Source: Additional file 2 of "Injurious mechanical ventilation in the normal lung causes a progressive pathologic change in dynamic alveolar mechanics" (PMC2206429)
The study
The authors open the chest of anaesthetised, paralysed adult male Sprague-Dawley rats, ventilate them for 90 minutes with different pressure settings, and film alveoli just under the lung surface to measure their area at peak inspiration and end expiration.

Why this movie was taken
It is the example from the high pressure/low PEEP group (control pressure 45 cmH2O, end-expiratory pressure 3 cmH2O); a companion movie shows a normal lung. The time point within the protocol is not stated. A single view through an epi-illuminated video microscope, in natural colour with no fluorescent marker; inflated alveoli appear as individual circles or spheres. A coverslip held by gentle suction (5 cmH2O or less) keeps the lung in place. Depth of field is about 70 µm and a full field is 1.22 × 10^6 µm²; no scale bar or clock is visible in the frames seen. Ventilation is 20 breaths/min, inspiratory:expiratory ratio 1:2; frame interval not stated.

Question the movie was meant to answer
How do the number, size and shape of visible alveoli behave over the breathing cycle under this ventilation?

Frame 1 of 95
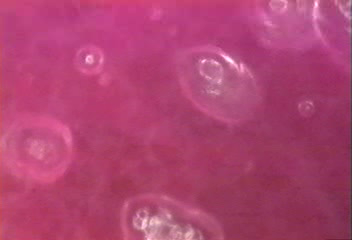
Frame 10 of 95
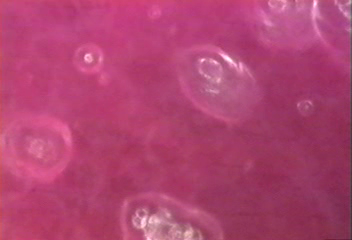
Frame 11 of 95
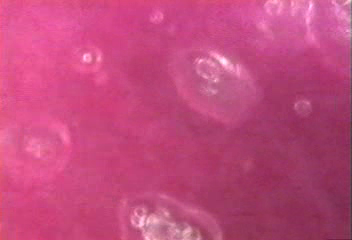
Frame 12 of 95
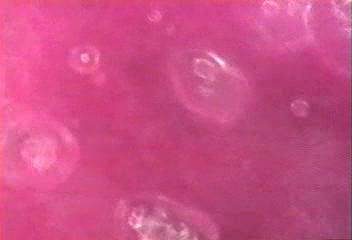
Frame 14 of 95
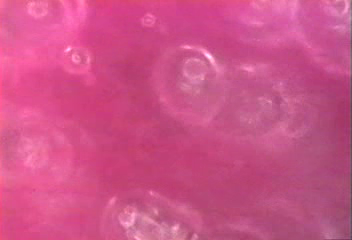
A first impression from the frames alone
The spaces that inflate are mostly the ones that lose their gas, while those that stay still keep it. Seen: the central oval, the pocket beside it, the left-edge space and the lower-edge space all hold gas at frame 1, enlarge or open in frames 12-24, and are absent at frames 40-95. The larger upper-left pocket, the small upper pocket and the faint pocket below the cluster do not inflate and still hold gas. The upper-left unit is the exception, because it opens and stays open. Inference: a high-pressure breath may break the liquid seals that held residual gas in place, so the gas can drain at the next low-PEEP expiration. One large breath would then leave less gas at the surface than before it. The notes record that the open set changed, but not this link between inflating and losing gas. It does not explain how these spaces came to hold gas before this breath, so they may reseal differently from breath to breath.

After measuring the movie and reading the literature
One breath changed which lung pockets held air
Over one large breath in an injured rat lung, 4 of about 9 visible air pockets lost their air, and although these 4 had expanded, 2 or 3 others that took part in the breath kept theirs, so one breath cannot show that expanding causes the loss.

The key tests could not be run: there is no second breath of an injured lung, no pressure trace and no focal stack. What follows concerns one breath in one field.

Before the breath, about nine gas-like pockets lie in a red, airless lung surface. During it several enlarge and new rounded spaces open. Afterwards four of the nine are gone: the central oval, the small pocket at its right, the left-edge pocket and the lower-edge pocket. Their colour falls near to background, and texture falls clearly in three but only from 1.43 to 1.13 in the left one. Landmarks return within 2 pixels, so the tissue did not slide away. If this movie shares the frame rate of the normal-lung movie, whose cycle is 90 frames, frames 91-95 match 1-5 in phase. At that phase 14.3% of pixels lost the gas-like colour and 3.0% gained it, against 0% within each rest period and at most 0.03% between breaths of the normal lung. The loss is therefore real at the imaged surface. Gas just below focus is not excluded; background texture differs slightly late in the clip.

The proposed rule, that inflating pockets lose gas and still ones keep it, is only partly borne out. Of seven units taking part in the breath, four lost gas and three ended with it: two upper-right pockets, which the first reader left out of the inflating group, and the upper-left unit. The upper-right pair is cut by the frame edge, so its enlargement is not measured. Only two non-inflating objects are securely kept; a third, the top dot, is ambiguous and may be debris. Fisher tests give p=0.029 for the most favourable count and 0.14, 0.43, 0.44 or 1.0 for others, all chosen after seeing the result.

The mechanism, broken liquid seals, is untested. Froth at frames 13-14 fits liquid or foam, but no seal is seen. Ordinary tidal recruitment and derecruitment, with a varying set left open, explains the loss with fewer assumptions. Because gas was present at frame 1, loss on every breath cannot be the whole story unless gas is sometimes replenished; that is inference.

The source caption describes popping open and collapse of most alveoli, and Figure 3 plots instability. The paper does not compare successive end expirations. The nearest opened paper states that an alveolus may be open on one breath and collapsed on another. This movie adds one example of that, and the remaining question needs the other breaths of this recording.

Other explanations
1. Seal breaking by inflation, gas then drains: about 10%. For: a frothy patch appears at the right pocket at frames 13-14; foam-like content in the lower pocket; fibrinous oedema in this group. Against: no seal is seen; 3 participating units ended with gas; it does not explain the gas present at frame 1. Untested.
2. Gas persists below focus: about 10%. For: depth of field 70 µm, strong defocus at frames 28-36, slightly different background texture late. Against: landmarks match within 2 px and are sharp; colour at the lost sites is near background (lower site 0.381, marginally above the 0.346-0.375 patches). No focal stack.
3. Splice, hold or change of ventilation: about 5%. For: frame-difference jump of 13.0 at 10-11 and sharpness drop 1.68 to 0.92 at 27-28. Against: the same spaces continue across both and timing resembles S1.
4. Separate question: some non-inflating objects may be microbubbles or surface debris rather than airspaces, about 40% for the dots. The top dots sit about 13 px from the earlier one where landmarks move 2 px. This would further shrink the comparison group of 2-3.

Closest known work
Nearest opened: PMC7338482 (passages read), mouse VILI. Its discussion says there may be variability between respiratory cycles, flooded alveoli may occasionally become re-aerated, and nearby alveoli may alternately collapse on subsequent cycles (citing Wu 2017 and Broche 2017). Same: the open set can change from breath to breath. Differs: no test of whether inflating predicts loss of residual gas. Left as new: only this one-breath example in surface video and the untested link.
PMC2206429 (opened; source): same movie, reports recruitment/derecruitment only.
PMC2151879 (passages): Tween-injured pigs, high tidal volume/low PEEP, fewer visible alveoli over three hours. Same direction, far longer time.
PMC4480795 (passages): rat in vivo microscopy after Tween, alveoli pop open and derecruit; no history of single units in the passages read.
PMC7895928 (passages): 4D X-ray imaging of recruitment/derecruitment; passages found did not address it.
PMC5702254 (Broche 2017): not opened, not in the open collection.

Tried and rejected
Drift out of view: rejected. Wrong phase: unlikely, S1 cycle 90 frames, but the shared frame rate is inferred. Slow later loss: no change 60-64 vs 91-95; lost sites nearly flat from frame 44, the right one easing from 0.349 to 0.334. Splice: jumps exist, features continue. Size alone: the lost right pocket is smaller than the kept small upper pocket, though the other kept non-inflating objects are tiny. Reading compression into the 12% radius fall of the small pocket: rejected, focus changed.

